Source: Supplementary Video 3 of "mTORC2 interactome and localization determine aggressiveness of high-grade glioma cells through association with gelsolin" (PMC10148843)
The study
The authors culture human glioblastoma cells (U87MG), switch mTORC2 signalling on with serum or block it with drugs or gene knockdown, and examine cell migration, the cytoskeleton and the proteins bound to mTORC2.

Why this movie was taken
It follows actin in living cells with and without AZD8055, an ATP-competitive mTOR inhibitor that acts on both mTORC1 and mTORC2. Top row: control; bottom row: AZD8055, 2 µM. Left: transmitted light (differential interference contrast); middle: SiR-Actin, a far-red actin dye shown in magenta (200 nM for 3 h before imaging); right: overlay. According to the methods, drug-treated cells were serum-starved for 24 h, then given serum-containing medium with the drug for imaging. Confocal microscope; the printed clock runs from 0 to about 15 h over 91 frames, so about 10 min apart (the methods say 15 min). No scale bar is visible in the frames seen.

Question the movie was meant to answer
How do the actin cytoskeleton and the behaviour of the cells compare between control and AZD8055-treated cells over time?

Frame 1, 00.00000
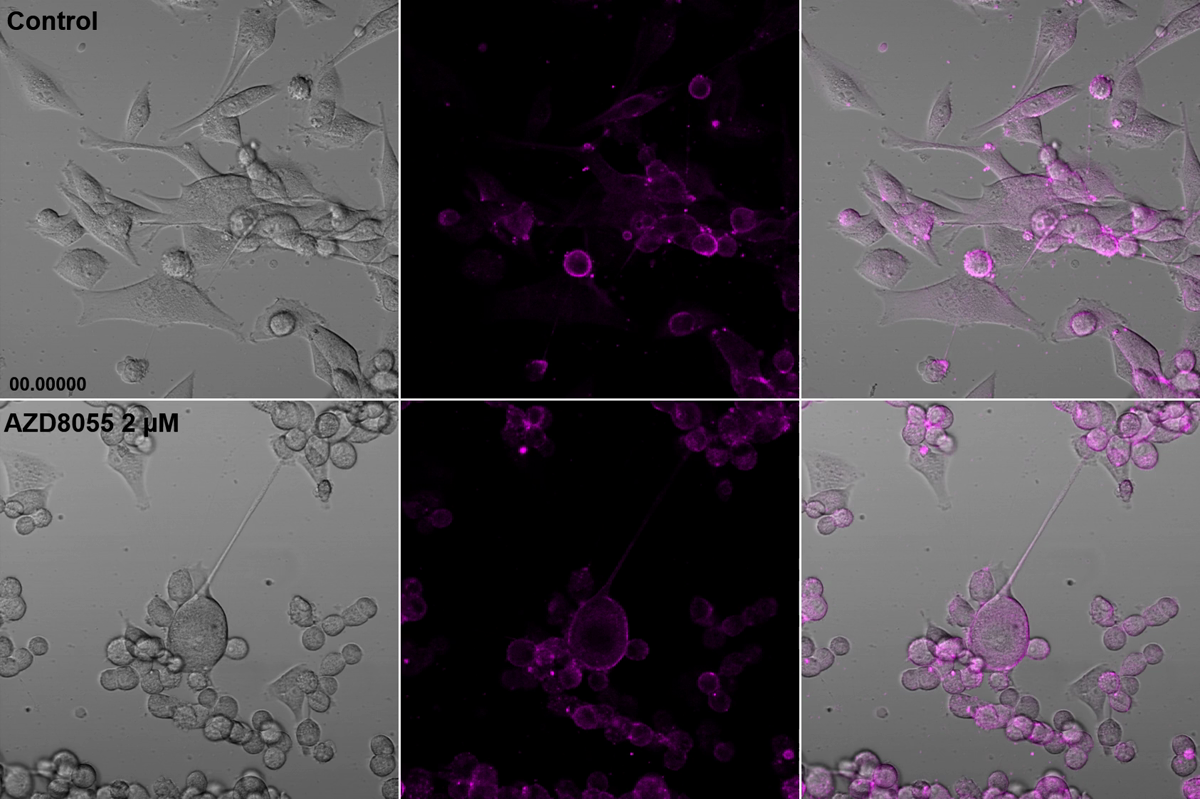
U87MG glioblastoma cells crawl by polymerising actin at a leading edge, gripping the substrate through adhesions and pulling the rear forward with actomyosin. From other work, serum growth factors activate mTORC2, which phosphorylates AKT, PKC and SGK kinases and influences Rho-family control of actin. AZD8055 blocks mTORC2 and also mTORC1, so the movie tests what cells do without either, and cannot by itself assign an effect to mTORC2. SiR-Actin reports filamentous actin; being jasplakinolide-based, it may itself mildly stabilise filaments.

Many control cells are already spread and polarised, with spindle or fan shapes and long processes, some piled into a central cluster. Their actin is faint, whereas scattered rounded cells carry a strong cortical ring. Part of that contrast is optical, since a confocal section cuts a round cell's cortex edge-on; these cells could be mitotic or weakly attached.

Most AZD8055-treated cells are round, with cortical actin, and gathered in chains and clumps. A few remain spread, and one very large cell, perhaps polyploid, holds a thin process reaching toward a distant cluster. The two populations therefore differ at clock zero, which may reflect early drug action, the 24 h starvation or plating differences; only later behaviour can help separate these.

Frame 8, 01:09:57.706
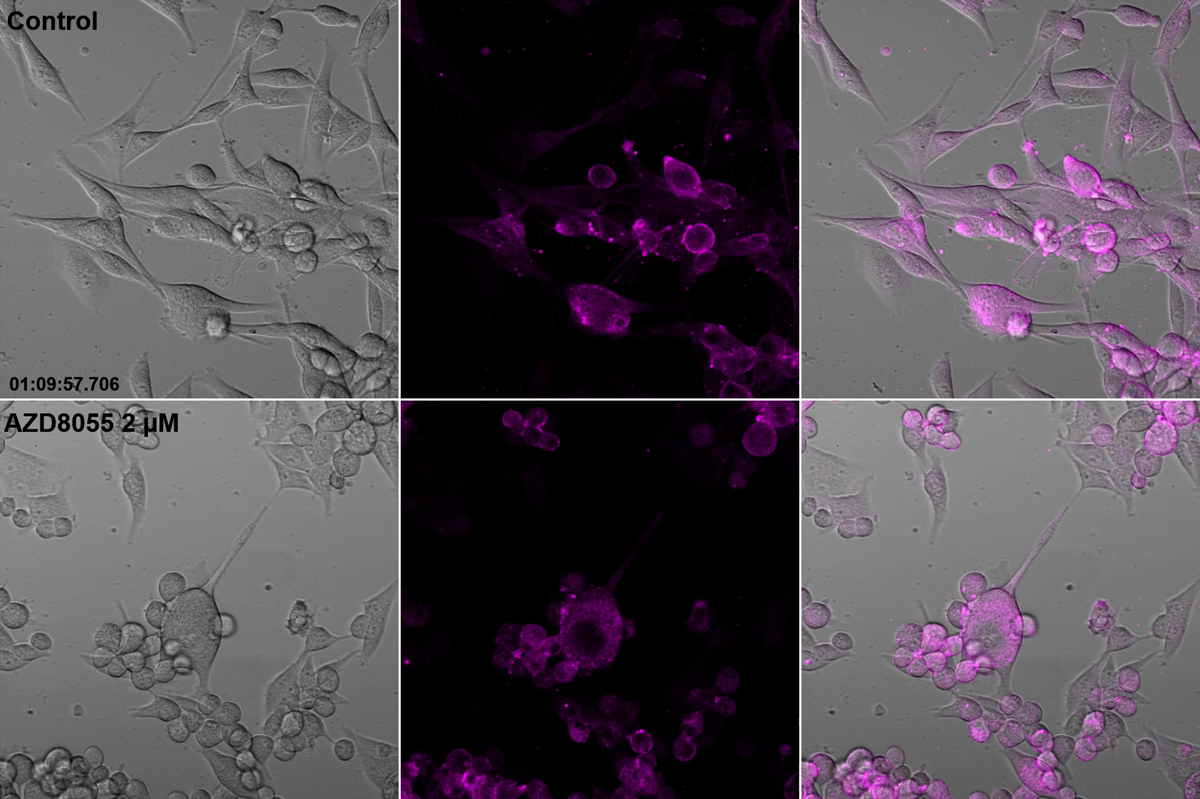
Control cells keep cycling through protrusion, contraction and respreading, and one divides within the first hour. A spread cell near the top pulls in by 00:09, is a sphere with a strong, even F-actin cortex by 00:19, and by 00:49 is two touching daughters. Their cortical signal is already dimmer, and one is flattening by 01:09, so rounding, cleavage and early respreading can fit into about an hour. The fan-shaped cell below the central cluster holds its flat sheet for about 40 min, then draws one end in within roughly 10 min as F-actin gathers there, probably because actomyosin contraction overcame its adhesions. A rounded cell below the cells left of the cluster becomes a spindle within about 40 min, so at least that one was not dying.

AZD8055-treated cells are still mostly round and move less, but they are not frozen: several along the chain and in the upper cluster flatten into polygons or spindles. The giant cell grows a taper on its lower side, and its long process swells midway while a thin strand keeps it tethered to the distant cluster. Its cortical ring gives way to diffuse actin around a dark centre, perhaps because it flattened through the focal plane. Some rounding at clock zero was therefore reversible despite the drug, favouring recent plating or serum re-addition as part of the explanation.

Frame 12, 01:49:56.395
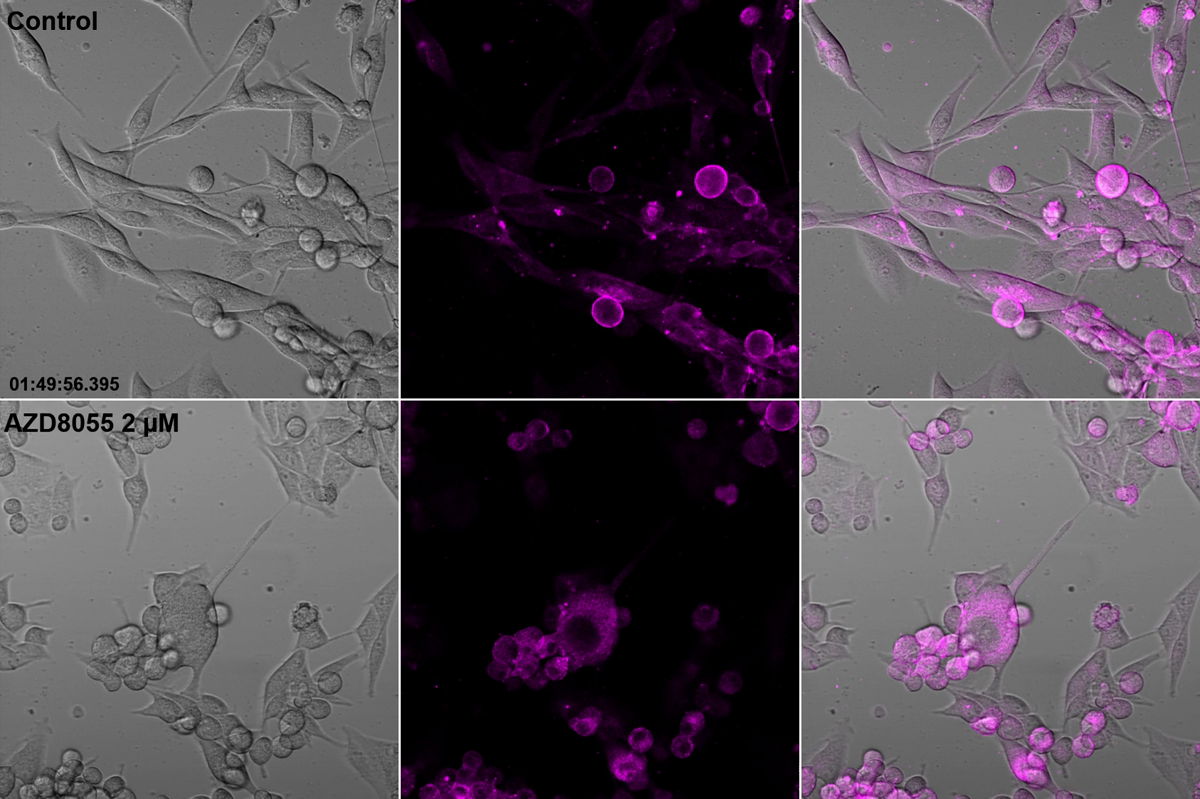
Control cells keep remodelling quickly. In the central cluster, a sphere that has kept an even cortex since about 00:49 gives way to two smaller, touching cells at 01:39, probably a division about 50 min after rounding. Close by, a pointed, actin-rich cell rounds within about 20 min, then stays a smooth sphere with a strong F-actin cortex. That suggests mitotic rounding, in which cortical actomyosin tension builds as adhesions release, but without a DNA marker or visible cleavage, simple detachment remains possible. Neighbouring cells lengthen and align into tighter strands. Below the cluster, the contracted fan-shaped cell stretches out again while a separate cell with an actin ring becomes distinct at its edge, so some of the F-actin I attributed to end retraction probably belonged to that overlapping cell.

AZD8055-treated cells still spread slowly: a round cell beside the giant cell flattens into an angular shape. The swelling in the giant cell's long process evens out, but a fine strand still ties its tip to the distant cluster and the cell body barely moves, so the process probably remains under tension. A nearby blebbing cell stays blebbed throughout, possibly stressed or dying. The drug has not abolished shape change, but migration remains limited.

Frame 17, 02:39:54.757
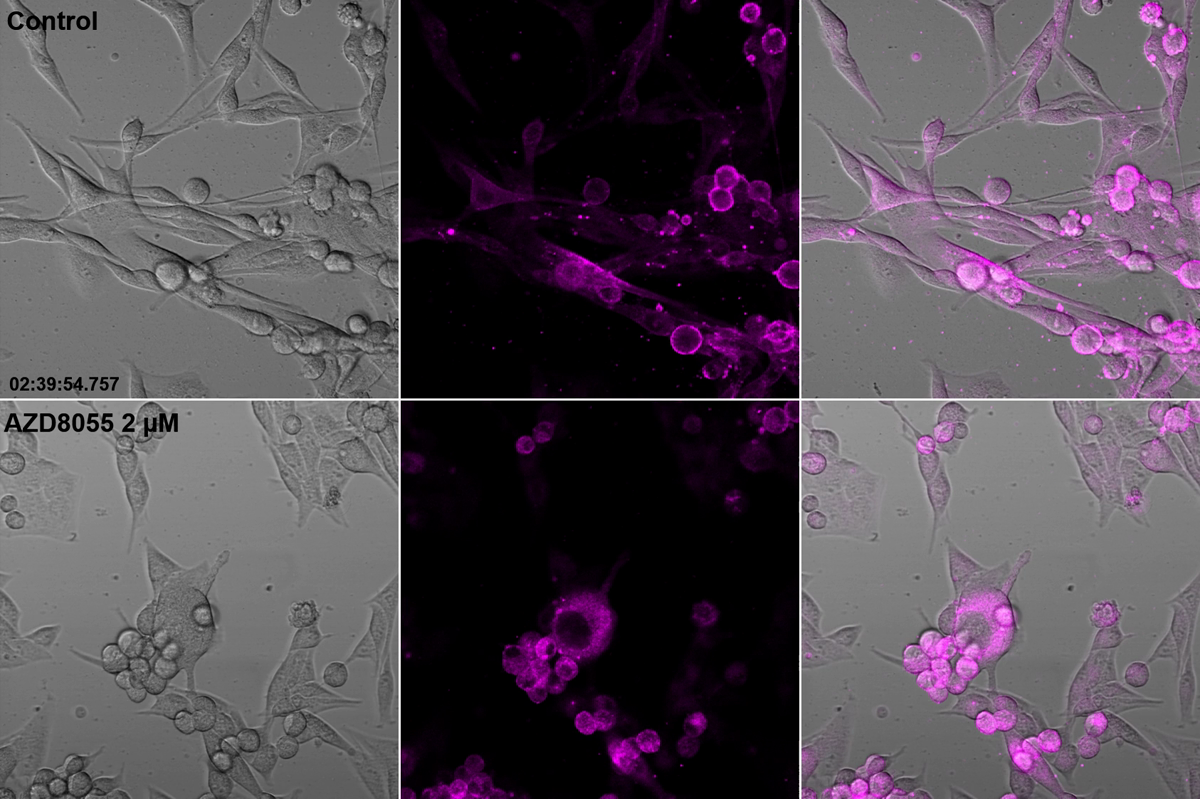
In the control, the smooth sphere in the central cluster divides. It is still single at 01:59, but by 02:09–02:19 two smaller, touching cells stand in its place, each with an F-actin cortex. This supports mitotic rounding over simple detachment; an actomyosin ring presumably made the cut between frames. The daughters have not respread by 02:39. A cell in the lower strand rounds from a lemon shape into a sphere in about 20 min, perhaps also entering mitosis. The blebbing control cell nearby breaks into small bodies, probably dying, so death is not confined to the drug.

Under AZD8055, the giant cell's process stays long and thin until 02:29, then collapses within 10 min to a bulb-tipped stump, as if its last adhesion failed under tension. An angular neighbour pushes out a pointed protrusion. Near the upper cluster, a small cell's actin signal flares by 02:09, then fades as the cell turns dark and granular, probably dying. No division has been seen here yet, while about three control cells have divided, but so few events from unequal starting states cannot establish a difference.

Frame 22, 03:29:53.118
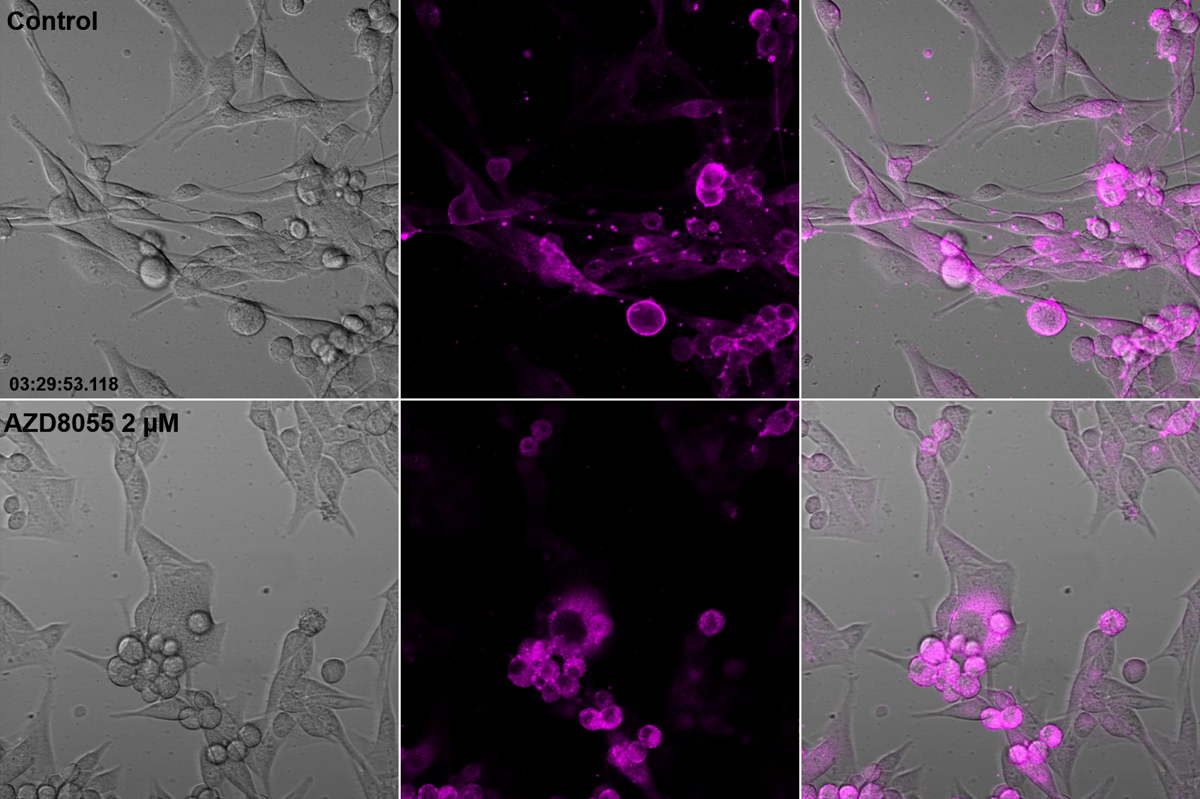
Control cells divide twice more. In the lower strand, the sphere that rounded by about 02:29 is dumbbell-shaped at 03:09, with a furrow across its middle, and by 03:19 is two small round daughters with dim cortices. Here cleavage itself is caught, about 40 min after rounding. Above the left strand, a small sphere round since about 01:09 breaks into blebs at 02:59 and resolves into two smooth cells by 03:09, probably a division after nearly two hours; one is a spindle by 03:29. Beside the lower-strand daughters, an elongated cell becomes lemon-shaped by 02:59 and is a sphere with a strong F-actin cortex by 03:29, probably entering mitosis too. The daughters in the central cluster are still round 70 min or more after division, while a neighbour's actin ring gives way to a lacy meshwork, probably respreading. A club-shaped cell slides down toward the left strand.

Under AZD8055, the giant cell absorbs its stump within about 20 min and resettles as a broad sheet, so the collapse was retraction rather than death. The angular neighbour's taper meets a spindle cell's slowly lengthening tip. The long-blebbed cell becomes compact and brighter in SiR-Actin, perhaps by contraction or altered dye uptake. Most clumped cells stay round: edges remodel, but bodies hardly travel.

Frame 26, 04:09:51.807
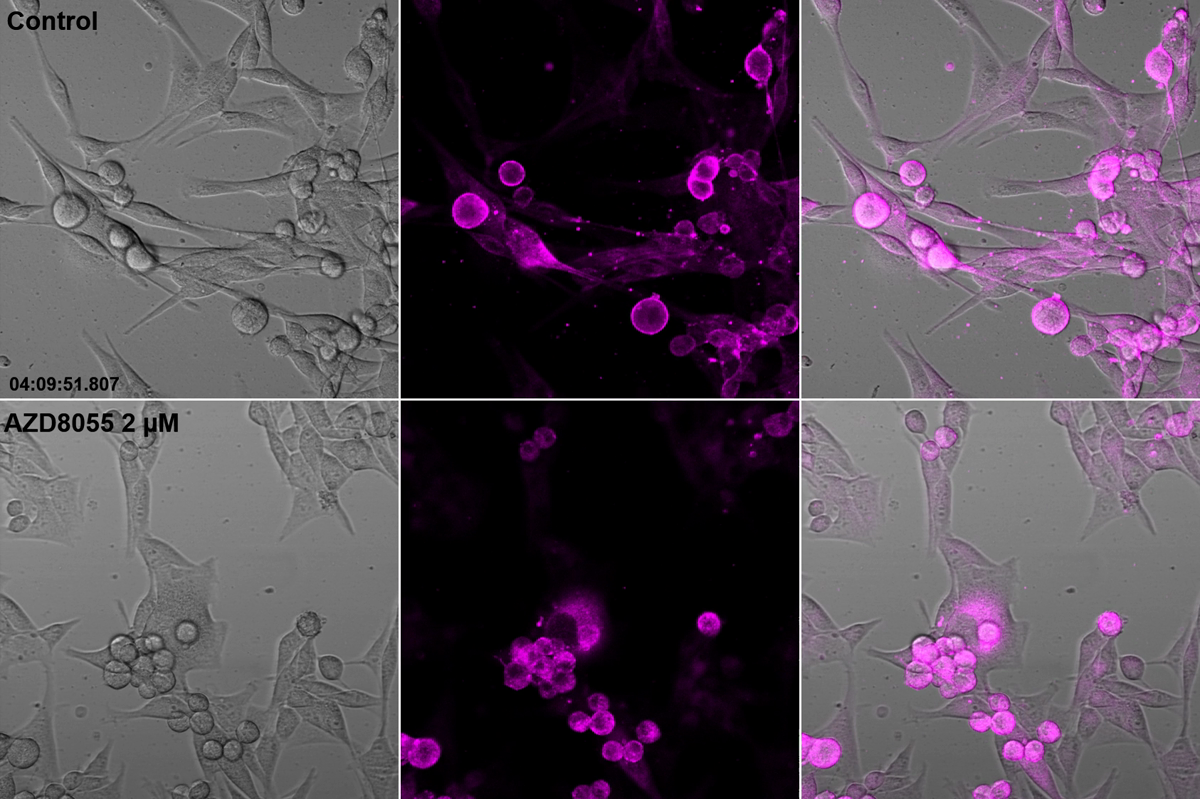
Control cells keep rounding up, and F-actin gathers at the cortex as they do. On the left, a dim triangular cell becomes a bright teardrop by 03:39, pulls in its remaining point and is a smooth sphere by 04:09. This looks like the rounding that preceded the earlier divisions, so mitotic entry is likely but unproven. The club-shaped cell that slid down beside it also rounds within 10 min, and an upper-right cell becomes a teardrop still holding a thin, actin-rich tail. The lower-strand sphere remains uncleaved 40 min on, growing only a small surface bleb, so it may be awaiting anaphase, arrested or simply detached. The central daughters are still round about two hours after division; respreading is slow for this pair, perhaps because neighbours crowd them.

Under AZD8055, the giant cell and clumps barely change, keeping their cortical actin. At the left edge, an oval cell rounds up between about 03:39 and 04:09 as its F-actin brightens, much as control cells do, so cells can still generate cortical tension and round with mTOR blocked.

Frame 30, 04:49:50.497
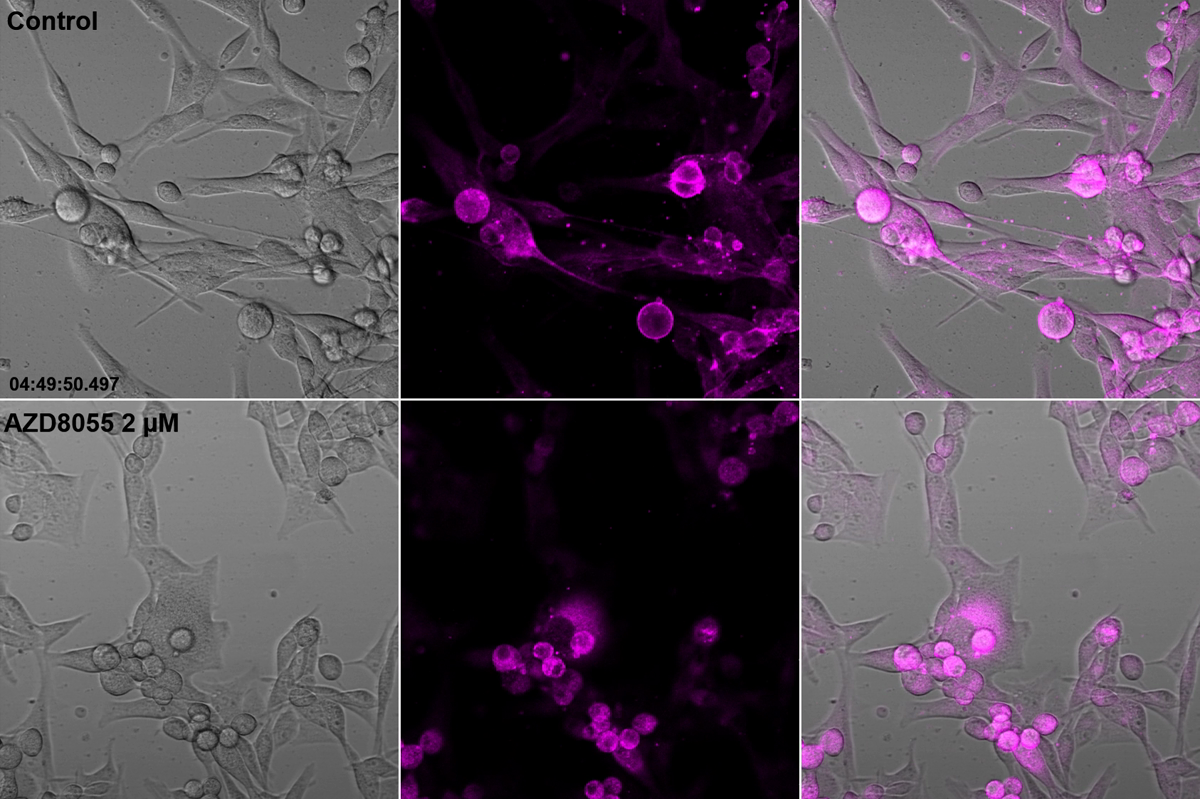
Control cells divide again, and a drug-treated cell probably does so too. The upper-right control teardrop withdraws its actin-rich tail and is nearly spherical by 04:39; ten minutes later two smaller, dimmer cells touch in its place. On the left, the small former club-shaped cell, round since 03:39, becomes two touching daughters by 04:39. Both support reading rounding as mitotic, with cleavage falling between frames. The left and lower-strand spheres stay whole, the latter now 80 min after rounding, so prolonged mitosis, arrest or detachment remain open. The central daughters press into a tighter pair with strong F-actin at their rims and contact and look flatter, perhaps starting to respread. Beside the left sphere, smooth cells abruptly become irregular and lumpy after 04:39, through ruffling and respreading or blebbing.

Under AZD8055, the large round cell at the left edge gives way to smaller, overlapping bodies by 04:29, about 20 min after it became fully round. Division is likely, but a neighbour and the field edge obscure it. A sphere emerges within the upper-right group as a spread cell rounds up by 04:39, while the central clump loosens and some members flatten. Full mTOR inhibition therefore does not prevent these shape changes.

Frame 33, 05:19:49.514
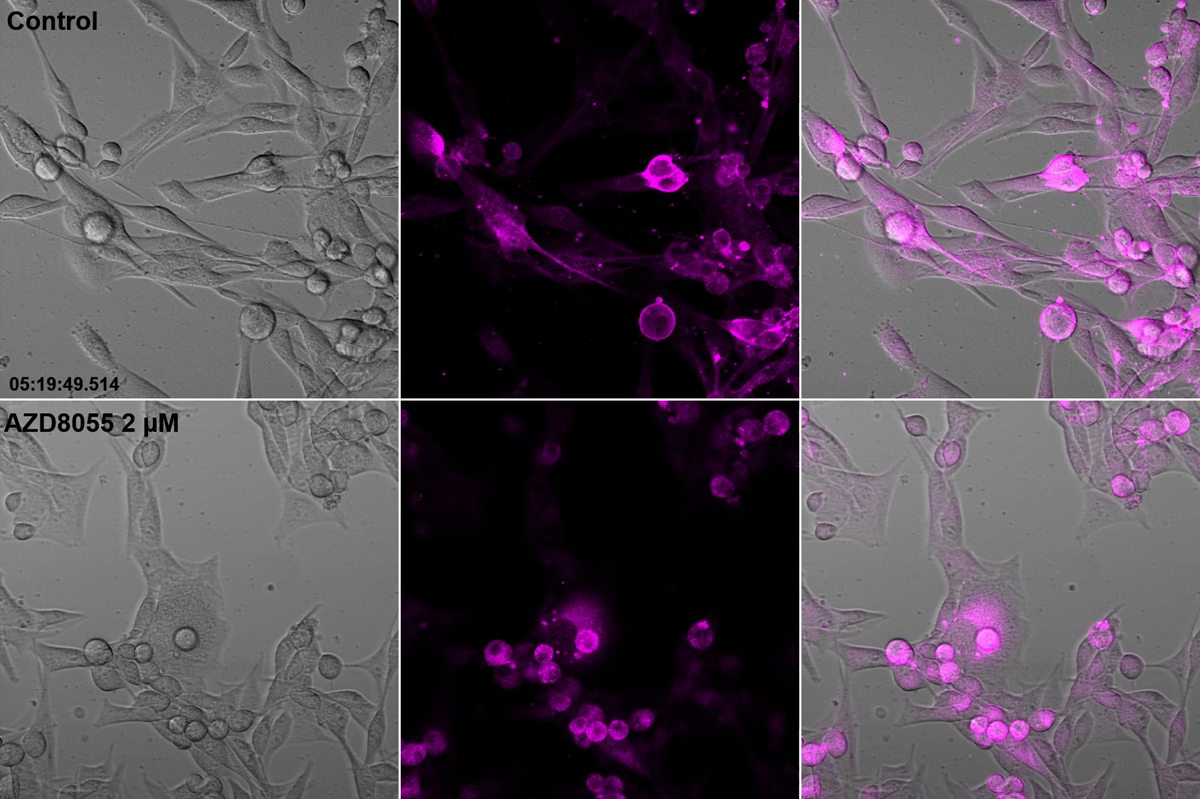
The left control sphere divides, about 50 min after becoming fully round. It is intact at 04:49, but by 04:59 its bright cortex has given way to lumpy, dimmer bodies, and by 05:09–05:19 two smaller, smooth cells lie there. Such brief blebbing is common at mitotic exit, when cortical tension is uneven. The lumpy body beside it also smooths, so the blebbing I noted there was probably not death. The lower-strand sphere stays whole about 110 min after rounding, making arrest or detachment more plausible. At the lower left, a long tapered cell shortens within 10 min into a rough-surfaced body, probably by actomyosin contraction after adhesion failure. Near the lower cluster, a cell fans out with dense F-actin, while the old daughter pair still stays rounded.

Under AZD8055, the upper-right sphere divides. It is single at 05:09, and at 05:19 two smaller cells touch in its place, about 40 min after it had rounded. The sister is faint in SiR-Actin, probably because it lies lower, below the focal plane, but is clear in transmitted light. A mitotic cell can thus round and cleave with mTOR blocked, at a pace within the control range. Some clump members flatten while others remain round with cortical actin; the giant cell scarcely moves.

